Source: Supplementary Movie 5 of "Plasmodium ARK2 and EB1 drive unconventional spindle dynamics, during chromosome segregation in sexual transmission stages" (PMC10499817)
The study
The authors tag ARK2 and EB1 in the rodent parasite Plasmodium berghei, film them live in the stages that develop in the mosquito, look for binding partners, and test what happens when each is reduced or deleted. In male gamete formation the genome is replicated three times, from 1N to 8N, within minutes and without nuclear division.

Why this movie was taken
It compares ARK2 with a kinetochore marker in the same living cell. The gametocyte comes from a genetic cross of two tagged lines and expresses ARK2-mCherry (red) and NDC80-GFP (green, kinetochores). Blue is DNA (Hoechst in the matching still figures). It was filmed 2 to 3 min after activation; Supplementary Movie 4 covers 1 to 2 min. Single merged panel, 14 frames, no printed clock or scale bar; the frame interval is not stated for this movie (5 s for the stills of the companion movie). The authors say that GFP and red signals photobleach after 2 to 3 min of filming.

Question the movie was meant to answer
Where are ARK2 and NDC80 relative to each other and to the DNA, and how do their positions and shapes change over time?

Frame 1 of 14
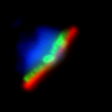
This is an activated male gametocyte of *Plasmodium berghei*, which normally meets its trigger in the mosquito gut. Within minutes it copies its genome three times, from 1N to 8N, inside a nucleus that does not divide. From other work, each round builds a spindle within the intact nuclear envelope, its poles coupled to the basal bodies that nucleate flagellar axonemes in the cytoplasm. NDC80 marks kinetochores, where chromosomes attach to spindle microtubules; ARK2 is an Aurora-related kinase whose place on this spindle the movie tests.

At 2 to 3 min the spindle already appears elongated, presumably in an early round. ARK2 forms a long, slightly bent band along one side of the DNA, strongest in its two outer arms and weak in the middle, so the kinase is probably enriched toward the spindle poles. NDC80 runs alongside on the DNA-facing side, but its brightest clusters lie in the middle and along one arm, with a fainter stretch reaching toward the other end. The kinetochores therefore seem spread along the spindle and not yet sorted into two polar sets, while ARK2 extends beyond them at both ends. Part of the sideways offset could come from movement between channel exposures; the lengthwise difference is more reliable. The DNA remains one undivided mass.

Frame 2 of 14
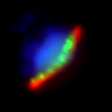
The spindle keeps its length but bows further away from the DNA, while its kinetochores redistribute along it. ARK2 still caps both ends and extends beyond NDC80, and it has thinned in the middle and along the inner part of the shorter arm. This strengthens the reading that the kinase is enriched toward the poles. The compact NDC80 cluster near the bend has become smaller, and the longer arm now carries several small separate foci. Kinetochores are probably sliding or being pulled along spindle microtubules, but most signal remains in the middle and shorter arm, so the two sides are still unequal. Rotation of the spindle or a focus change could also make clusters appear to split.

NDC80 still lies on the DNA-facing side of ARK2 all along the spindle, with a slightly narrower gap. The whole cell shifted sideways between these two frames, so movement between channel exposures may account for part of that gap. A faint ARK2 pool fills the rest of the nucleus and reaches past the spindle on its outer side. The bow may mean that a long, stiff spindle is being bent within the nucleus, but its middle is not visibly at the nuclear edge. The DNA remains undivided.

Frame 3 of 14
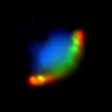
The kinetochores are now gathering toward the two spindle poles, the first sign of sorting into two sets. In the longer arm, NDC80 has gone from weak foci to two bright ones lying within the ARK2 cap. In the shorter arm, its clusters sit closer to the tip, and the compact cluster near the bend has given way to a diffuse bridge. Spindle microtubules are probably carrying sister kinetochores poleward, as in anaphase, but the bridge suggests some lag behind, unless the middle of the spindle has simply left the focal plane.

ARK2 remains concentrated at both ends and is now very weak in between, so kinetochores are moving into the zones it already occupied. The spindle curves more evenly around the DNA, its ends slightly closer together but its length along the curve about the same: it has bent or rotated rather than clearly elongated. The DNA mass stays whole, so kinetochores are separating without visible division of the bulk chromatin.

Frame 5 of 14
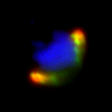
The spindle parts in the middle as the kinetochores complete most of their move to opposite poles. ARK2's thin strand across the middle sinks to the level of the faint nuclear pool and leaves two tapering arms, so the spindle has probably split into two half-spindles. In other male gametocytes the kinetochore bridge likewise parts into two rods that contract to foci (PMC7340582). NDC80, a chain with a bridge two frames ago, now forms two dense polar clusters: in the longer arm its two foci close up and begin to merge, and in the shorter arm they gather up to the tip. The bridge fades into weak patches. One patch appears to move from about two fifths to a quarter of the way between its pole and the opposite one, toward the longer arm's pole, so a few kinetochores probably lag. Photobleaching alone would not concentrate signal at both ends.

The straight distance between poles shrinks slightly, so separation here comes mainly from movement along the spindle. Shortening of the half-spindles could carry kinetochores poleward, as in anaphase A, although *Plasmodium* kinetochores attach to the sides of spindle microtubules (PMC10199041), so sliding along them is also possible.

ARK2 withdraws its inner tails into shorter, rounder caps that largely overlap NDC80 and reach just beyond it at both tips. NDC80 trails further inward than ARK2 in each arm. The DNA stays one mass despite two polar kinetochore sets.

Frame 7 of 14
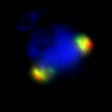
The kinetochores finish most of their sorting into two sets at opposite edges of the DNA. NDC80 loses its bridge first; then the short inner tail in the shorter arm draws into the polar cluster, leaving a rounded cap. The longer arm's set also compacts, but its diffuse tail resolves into one small NDC80 focus that still trails it on the DNA-facing side and comes no closer to the cluster in this interval, supporting the idea of a lagging kinetochore.

The poles shift around the DNA without moving apart, so poleward transport still explains the separation better than spindle elongation. Loss of signal between them suggests that the spindle's middle has been cleared of kinetochores and that the two half-spindles have shortened, though microtubules are unlabelled and defocus could hide weak links.

ARK2 shrinks to compact caps that overlap NDC80 but lie slightly outside it, away from the DNA, as expected for a pole-enriched kinase. The offset points outward at both poles, in opposite directions, so a uniform shift between channels cannot explain it. Whether any kinase is released cannot be judged, because brightness is not comparable between frames. The bulk DNA remains undivided.

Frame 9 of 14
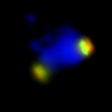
The kinetochores now sit as one compact set at each pole, so this round of segregation looks essentially complete. The lagging NDC80 focus first moves closer to its polar cluster, to a little over half its earlier distance, and then can no longer be told apart from it. It has probably been pulled in, although that pole also dims relative to the other in both markers, suggesting some loss of focus. At the opposite pole NDC80 flattens into a short bar along the DNA edge. This could be kinetochores lining up side by side, or the start of a new spindle there, but no second focus pair has separated yet.

ARK2 still caps the outer side of both NDC80 sets, with the offset pointing in opposite directions at the two poles, so the kinase lies poleward of the kinetochores. The poles stay nearly equally far apart, with continuous DNA between them, so kinetochore separation still does not divide the nucleus.

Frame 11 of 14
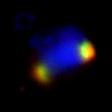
The system holds its segregated state: one kinetochore set stays at each pole, no set splits in two, and the poles keep nearly the same separation across undivided DNA. This looks like a pause between rounds, in which replication may continue and the basal bodies may prepare the next spindles, though neither can be seen here.

At the pole where NDC80 had flattened into a bar, it broadens into a rounded cluster and then shows only a slight, uneven extension along the DNA edge. That weakens my suggestion of a new spindle there; the bar was probably a passing arrangement or view of the same clustered kinetochores.

ARK2 overlaps NDC80 almost completely in one frame and then again caps its outward side at both poles, so the kinase stays at the poles after segregation. A faint ARK2 haze is visible in the nucleus, as it was around the elongated spindle. Its strength rises and falls with the display scaling of each frame, so it shows that a diffuse pool exists, not that ARK2 is leaving the poles.

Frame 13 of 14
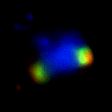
The nucleus remains in its segregated state: the two kinetochore sets stay at opposite edges of continuous DNA, with the distance between ARK2 poles nearly unchanged. The pole axis turns by a few degrees, mainly because the brighter pole shifts along the nuclear edge; the nucleus itself may be turning. The poles therefore seem to be held apart without further elongation, perhaps by their link to the basal bodies, which are not visible here.

NDC80 spreads into a broader band along the DNA edge at the brighter pole, but its strongest part shifts from frame to frame and no two sets separate. The kinetochores may be rearranging before the next spindle forms, though this is not yet evidence of one; a tilt of the cluster would look similar.

ARK2 keeps to the outward side of NDC80 at both poles, and the offset is now larger than two frames ago, as the NDC80 sets lie slightly further inward while the ARK2 poles hold their distance. Kinetochores may be loosening from the poles, or the poles may be tilting in the focal plane. Brightness cannot show whether ARK2 is being released.

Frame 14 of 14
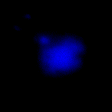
The DNA remains one continuous mass at the end of the movie, so the nucleus has sorted its kinetochores to two poles without dividing its chromatin. Only the DNA is visible in this last frame. NDC80 and ARK2 disappear together at both poles in a single step, and not even diffuse signal or background remains. Bleaching or release from the spindle should be more gradual and should leave some of it, so these channels were most likely not recorded here. The loss says nothing about kinetochore disassembly or kinase release, and whether the two sets later split for another round stays open.

Without the markers, the DNA edge shows a shallow notch where the brighter pole lay, already faintly present beneath NDC80 one frame earlier. The pole and its clustered kinetochores may occupy a DNA-poor pocket at the nuclear edge, though this is one view of a blurred outline. The DNA also looks rounder, but a small tilt or focus change could explain that.

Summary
This male gametocyte sorts its kinetochores to two poles while its DNA stays in one mass, almost certainly in the first of its three rounds, since one spindle becomes two foci at about the time reported for that round (PMC7340582). The movie covers about 2 to 3 min after activation; the frame interval is not given, and times within it would be estimates (about 65 s in total if frames are 5 s apart). In frames 1 and 2, ARK2 marks a long, bent band along one flank of the DNA, strongest in its outer arms, with NDC80 unevenly spread beside it. By frame 3, NDC80 is moving toward both ends and leaves a diffuse bridge, while ARK2 keeps only a thin strand across the middle. By frames 4 and 5 that strand is lost, the spindle has probably split into two half-spindles, and NDC80 forms two polar clusters. By frame 7 the bridge is gone except for one trailing focus, which moves closer in frame 8 and has merged with its set by frame 9. ARK2 meanwhile shortens into polar caps. The poles do not move apart, so kinetochores probably travel along the spindle or with its shortening halves. From frame 9 to 13 the two sets stay at their poles, and no next spindle is seen. Frame 14 shows only DNA, because the marker channels were most likely not recorded.

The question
The movie answers this partly: clearly for relative position, less so for timing and mechanism. ARK2 begins as a band reaching beyond NDC80 at both ends (frames 1 to 3), and both become compact polar clusters that largely overlap (frames 5 to 7). ARK2 then caps the outward side of NDC80 (frames 7 to 13). The offset points in opposite directions at the two poles, so a uniform channel shift cannot explain it. Both markers end at opposite edges of undivided DNA. A faint ARK2 pool also fills the nucleus around the spindle. Spindle assembly came earlier and the next round is not shown. Microtubules and basal bodies are unlabelled, and this is one cell. Frames appear to be scaled separately, so changes in brightness over time cannot show bleaching, recruitment or release.

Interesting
ARK2 stays poleward and leaves the middle of the spindle as the kinetochores separate, unlike Aurora B in animal cells, which moves to the central spindle in anaphase (PMC7337490). In *Plasmodium* it is ARK1, not ARK2, that partners the INCENP proteins (PMC12946202), so ARK2 need not behave like Aurora B. Its position suggests a role at poles or on polar microtubules. I am fairly confident of the position, but not of the role. Imaging ARK2 with tubulin and a basal body marker, then acutely depleting ARK2, would test it.

The straight distance between poles shrinks by about a sixth (frames 1 to 9) while kinetochores separate, and the spindle bows early. Anaphase A-like movement under confinement by the nuclear envelope could explain both, but kinetochores here attach to the sides of microtubules (PMC10199041), so sliding is an alternative to shortening. My confidence is moderate, because tilt also shortens a projected distance. Fast three-dimensional imaging with labelled tubulin and envelope would separate these explanations.

One small NDC80 focus trails its set up to frame 7, closes in during frame 8 and then merges with it. It may be a late or wrongly attached chromosome that is recovered before the next round. My confidence that it was pulled in is moderate, since that pole also dims; that it was wrongly attached is a guess. Tracking individual labelled centromeres across many cells, with and without ARK2, would show how often kinetochores lag and whether ARK2 matters.

